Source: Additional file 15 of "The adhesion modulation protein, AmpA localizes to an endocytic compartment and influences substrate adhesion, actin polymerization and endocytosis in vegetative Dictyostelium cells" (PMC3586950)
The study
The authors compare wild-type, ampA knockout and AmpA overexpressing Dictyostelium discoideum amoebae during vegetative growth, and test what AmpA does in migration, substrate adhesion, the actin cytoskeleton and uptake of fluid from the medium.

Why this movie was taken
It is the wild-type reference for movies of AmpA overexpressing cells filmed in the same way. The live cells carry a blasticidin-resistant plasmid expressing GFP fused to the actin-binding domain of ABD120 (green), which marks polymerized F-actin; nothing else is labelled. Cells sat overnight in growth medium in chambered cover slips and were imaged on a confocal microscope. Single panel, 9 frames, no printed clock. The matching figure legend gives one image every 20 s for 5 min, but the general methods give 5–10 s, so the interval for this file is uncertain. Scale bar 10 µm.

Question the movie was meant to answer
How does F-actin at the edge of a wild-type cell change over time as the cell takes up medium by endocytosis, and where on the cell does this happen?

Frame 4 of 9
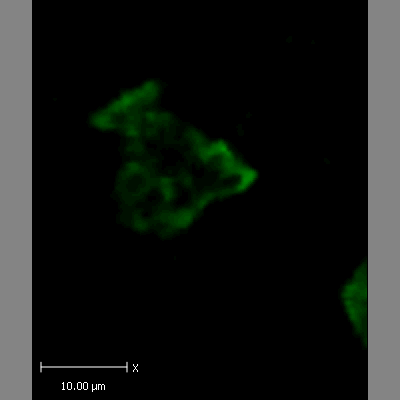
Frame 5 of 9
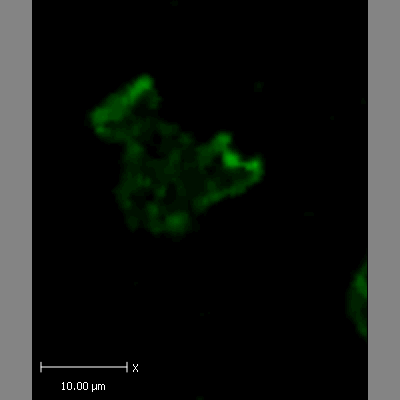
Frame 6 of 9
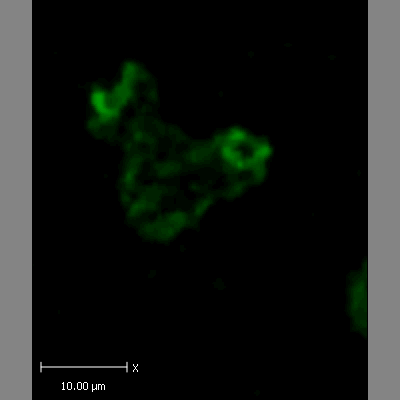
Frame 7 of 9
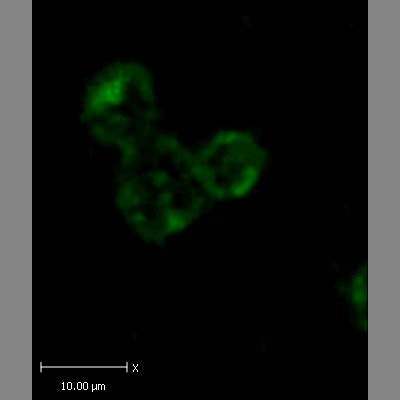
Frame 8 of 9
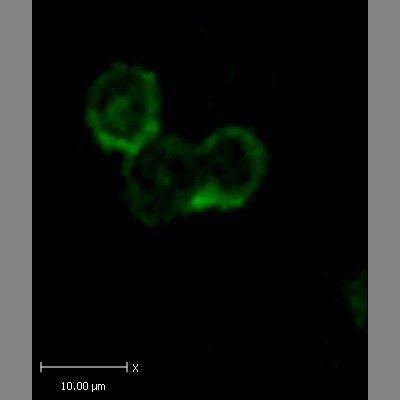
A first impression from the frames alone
Both fronts pass through a similar shape sequence, with the side front about one frame ahead. The side protrusion becomes indented in frame 5, carries a nearly closed F-actin ring in frame 6, becomes a round lobe with a faint rim even on its body-facing side in frame 7, and opens into the body in frame 8. The narrower end becomes hollow in frame 6, fills over in frame 7, becomes a lobe rimmed on its neck side in frame 8, and opens in frame 9. One similar sequence at two sites suggests a stereotyped programme, for example cup formation, closure and actin disassembly, or concave front, blebbing and cortex repair. The near-synchrony, at sites over 10 µm apart, could also reflect a shared cue such as a change in pressure, tension or available actin. Both causes are inference. There are only two events, and the body-facing rim of the side lobe in frame 7 is faint.

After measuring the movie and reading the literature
Two drinking cups on one amoeba, loosely synchronous
In one growing amoeba, two actin-rich fronts each hollow out and then round up into a ball-like lobe at about the same time, as expected for ordinary fluid-drinking cups that the paper already illustrates, but which front leads and whether they share a trigger cannot be told from one pair in one thin slice.

The deciding tests are missing: this film has no fluid tracer, membrane marker or depth, and only one wild-type pair of fronts. The test that could be run on the one-frame lead came out mixed, with shape matching against it.

A growing Dictyostelium cell drinks by raising actin-walled cups that close over medium. The first reader saw two fronts of one cell follow a similar sequence, the side front a frame ahead. In 2 of 2 fronts the actin-rich edge becomes concave, then rounds into a lobe that rejoins the body. The side front is notched in frame 5 and carries a closed ring in frame 6, far above any ring-like pattern elsewhere in the cell (34-37 against at most 14.8). Its frame 7 rim beats the background in eight of nine frames, though the body-facing part is faint; in frame 8 the band is gone. The narrow end is hollow in frame 6 but never ringed, holds a bright patch in frame 7, has a clear neck band in frame 8 (about 90 against 20-32), and a wider neck, still crossed by moderate actin, in frame 9. So the ring is 1 of 2 and clear opening 1 of 2.

Peak actin and indentation put the side first by a frame, and actin levels correlate better at a delay of one or two frames than at none. Whole-shape matching favours no delay in 12 of 16 settings. Both orders beat shuffled frames, so a shared broad order stands; the lead does not. Random events would fall within one frame 31% of the time.

In two overexpressing cells, paired cups lie within one or two frames in three of three pairable episodes by eye, but one cup had no partner, the leader changed, and cups form almost continuously. A closed ring recurs in one of two, the round lobe in neither.

The paper prints this film as Figure 9C with arrows on both fronts, and describes cups opening, engulfing and retracting with loss of actin. Figures 1E and 5E show migrating cells without such lobes. The nearest study opened, PMC7614961, describes the cup life cycle, lasting 30-130 s; bleb work describes actin left behind at concave sites. Most likely (inference) these are two ordinary cups, perhaps with bleb-like rounding, seen in one slice. What remains new is only possible coupling between distant cups, untested here. Dextran, a membrane marker and fast 3D imaging of many cells would settle it.

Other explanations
1. Cup followed by bleb-like expansion, old actin left inside and a new rim formed: about 20% as main account of the lobes. FOR: narrow end f7 bright patch within a dimmer outline, f8 central remnant (about 40) with a rim; blebs prefer concave regions and leave ABD-GFP scars. AGAINST: frames too slow for blebs, no membrane marker, an en-face or tilted cup wall looks the same.
2. Optical-section effect as whole cause: about 8%. FOR: in-plane area and signal rise. AGAINST: outline and necks change coherently over frames.
3. Shared pressure, tension or actin cue: about 7%. FOR: near-coincidence here and in 3 of 3 pairable overexpresser episodes. AGAINST: 31% chance level, one unpaired cup, changing leader, near-continuous cupping, lag unresolved.
4. Early cytokinesis with ruffling poles: about 3%. FOR: f9 bilobed. AGAINST: neck widens in f9, fronts not on one axis, no rounding at start. No nuclear marker.

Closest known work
NEAREST: PMC7614961 (passages opened): same - Dictyostelium cups expand and close at lip or base, 30-130 s; lobes of a composite cup can release several macropinosomes almost simultaneously. Differs - 3D with PIP3 marker; simultaneity within one composite cup, not two distant fronts.
PMC7616836 (passages opened): same - cup closure, coat lost in seconds, membrane delaminating from the scaffold. Differs - no pairing of separate cups.
PMC5154761 (passages opened): same - several F-actin cups per cell, abrupt rim collapse. Differs - no timing between cups.
PMC5532237 (passages opened): same - blebs from concave regions, ABD-GFP scar. Differs - chemotaxing under agarose.
PMC5813501 (one passage opened): self-organising PIP3 patches; nothing on synchrony there.
PMC4900667 (abstract only): tension as long-range inhibitor in neutrophils.
LEFT AS NEW: only possible timing coupling between two distant cups, from one wild-type pair, unproven.

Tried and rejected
Ring score: confirms the f6 side ring, rejects one at the narrow end; first null contaminated by the fronts, rerun without them. Shape matching: went against a one-frame lead (lag 0 best in 12 of 16 settings). Actin lag correlation: favours 1-2 frames, n=4-5. Fluid-filled f8 side lobe: mean 13-14 is low, but deep-interior discs in other frames are as dark, so no fluid claim. Automated concavity in overexpressers: mask failure, discarded. 'S17 out of phase' in my first draft: withdrawn after the close-up. Saturation and repeated frames: excluded.

